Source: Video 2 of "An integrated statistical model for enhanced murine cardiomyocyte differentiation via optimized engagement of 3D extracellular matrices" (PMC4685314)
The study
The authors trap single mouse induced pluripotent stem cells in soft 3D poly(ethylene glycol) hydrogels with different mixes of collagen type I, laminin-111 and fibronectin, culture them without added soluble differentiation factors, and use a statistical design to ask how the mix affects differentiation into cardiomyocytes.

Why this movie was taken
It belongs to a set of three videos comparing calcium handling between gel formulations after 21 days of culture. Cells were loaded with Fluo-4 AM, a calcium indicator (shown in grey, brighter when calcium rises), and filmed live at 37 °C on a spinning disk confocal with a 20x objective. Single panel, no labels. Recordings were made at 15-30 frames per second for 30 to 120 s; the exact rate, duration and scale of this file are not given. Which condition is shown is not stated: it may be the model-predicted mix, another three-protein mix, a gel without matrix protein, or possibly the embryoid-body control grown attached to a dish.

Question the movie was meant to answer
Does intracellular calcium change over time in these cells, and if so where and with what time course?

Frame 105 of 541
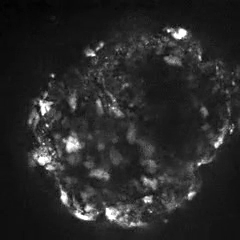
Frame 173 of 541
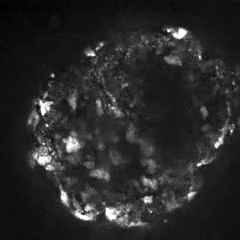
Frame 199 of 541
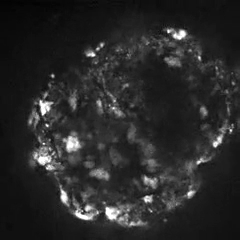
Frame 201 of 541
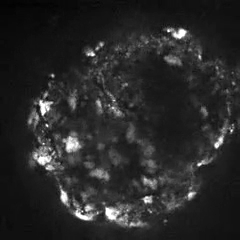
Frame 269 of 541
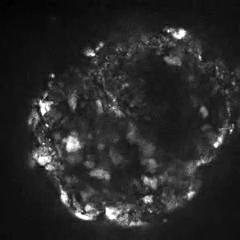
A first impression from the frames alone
Beat intervals group near one, two and three times a short unit, so the long pauses may be dropped beats and not slow pacemaker recovery. The notes time notch beats at about 4-6 frames in fast runs, 10-13 in slow rhythm and 14-16 in the pauses. These lie roughly at 1x, 2x and 3x of a 5-frame unit. The pause is about the same after a five-beat run (71-90), an eight-beat run (137-171) and the run at 435-463. Overdrive suppression usually deepens with longer driving, so a near-constant pause is not what it best predicts. The 10-frame gap between runs at 379 and 389, treated in the summary as an exception, would be one dropped beat inside a single longer run. Inference: a fast source or a subthreshold oscillation may keep time while conduction to the notch succeeds 1:1, 2:1 or 3:1. The slow intervals of 11-13 and single intervals of 7 fit the multiples only loosely, and the one-frame resolution is coarse.

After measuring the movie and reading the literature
Heart-cell pauses look like recovery, not dropped beats
A ball of stem-cell-derived heart cells alternates slow beating with short fast runs, and its beat intervals do not fit a hidden fast clock that skips beats; a pacemaker slowing briefly after each run fits better but was not tested directly.

This rests on one spheroid and 63 beats; nothing was paced and no voltage was recorded, so causes are untested. The reader's beat times are right, but the arithmetic built on them is not. Notch calcium and tissue displacement give the same 63 beats: slow ones about 11.3 frames apart, fast runs about 4.84 apart, and pauses of 13.8 to 16.2 frames after four long runs.

If slow beats and pauses were dropped beats of a hidden fast clock, intervals should sit on whole multiples of the fast one. The slow interval is 2.34 fast units, and non-fast intervals are no closer to multiples than chance. In favour of the reader, the first beat after a run falls near three units in 3 of 4 long runs; later beats lose that phase. At the predicted missed times nothing in the imaged section brightens, though the same map finds real beats easily.

The pause is not clearly constant, nor clearly growing. Across six runs it rises with the number of fast beats (exact p 0.05), but among the four long runs there is no relation (p 0.5). What does hold is gradual recovery: even without the pause itself, intervals shorten afterwards (p 0.001), in 4 of 6 sequences, with 2 flat. That suits a slow pacemaker recovering after fast drive, as known in paced hearts. I put this at about 50%, with plain switching between two rates at about 30% and dropped beats at about 15%.

One part of the idea has a real counterpart. A small cluster at the top edge fires on its own between notch beats, early on about twice as often. In 14 of 14 clean extra beats the notch did not respond, and no other region did on average. Notch intervals are equal with and without these beats (11.3 frames, 13 each). The cluster also fired at frame 387 in the gap between 380 and 389 and once inside 2 of 4 pauses, but was silent in the other two. It is a local rhythm that does not spread, and a poor candidate for the master clock.

The other movies lack the pattern: S1 beats regularly in calcium, and S3 has regular motion without calcium transients, as the paper says. The paper calls the +++ and PEG traces fast and sporadic, Fig. 5b shows uneven trains, and Fig. 4d shows sparse Cx43 in +++, which would fit weak coupling if this is that gel. It does not analyse runs, pauses or separate sites in the passages read; Fig. S4 was unavailable. This is a new case of a known kind.

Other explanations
1. Two-rate switching with no true suppression, about 30%. For: two clear interval groups; pause length does not track run length within the 4 long runs. Against: graded intervals after 4 of 6 pauses.
2. Dropped beats from a fast source (1:1, 2:1, 3:1), about 15%. For: first post-run beat near 3 units in 3 of 4 runs; top fires at 387 in the 380-389 gap; top beats about twice per notch beat early; one top beat falls inside 2 of 4 pauses (98, 184). Against: ratio 2.34, phase lost after the first beat, nothing else at predicted missed times, top silent in the other 2 of 4 pauses, and top extra beats do not shift the notch. A source out of focus or a signal without calcium is not excluded.
3. Motion or compression artefact, under 2%: calcium survives motion correction; displacement at clean extra top beats is at most 0.25 pixel.
4. Dropped or duplicated video frames, under 3%: none duplicated; S3 motion is regular to one frame at the same frame count.

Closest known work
Nearest opened: PMC4332283 (by find words), guinea-pig hearts: faster pacing lengthens the recovery interval, though digoxin can shorten it. Same: long interval after fast beats. Differs: imposed pacing, rate rather than run length.
PMC8178324 (by find words): mouse primary and hES cardiomyocyte clusters beat slower than many constituent cells. Same: fast cells need not set the rhythm. Differs: synchronised clusters, no isolated group or runs.
PMC8920264 (by find words): pacemaker site moves in 2D stem-cell cardiomyocytes. Differs: no run-pause timing.
Abstract openings only: PMC9780451, PMC8069964 (sinoatrial cells with different rates, cluster hierarchy), PMC6004038 (re-entry in HL1-6).
Left as new: only this instance, a mouse iPSC spheroid in gel with spontaneous runs and one edge group that does not spread. Bursting with overdrive suppression in cultured heart cells is recalled from memory; searches did not return those papers.

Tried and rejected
Unit scan: best unit 6.54, R 0.62, p 0.52. Phase prediction after runs: fails after the first beat. Silent beats in pauses and mid-slow cycles: none. Run length against pause within 4 long runs: no relation. Top cluster as driver: extra beats do not change notch intervals; coincidence beyond shifted controls in frames 3-128 only marginally (p 0.048), in 128-260 and 420-541 clearly (p 0.000, 0.017), not in 260-360 or 360-420 (p 0.14, 0.083). The site near (217,142) is mainly motion, so the top cluster near (180,31) was used as the "edge cluster".

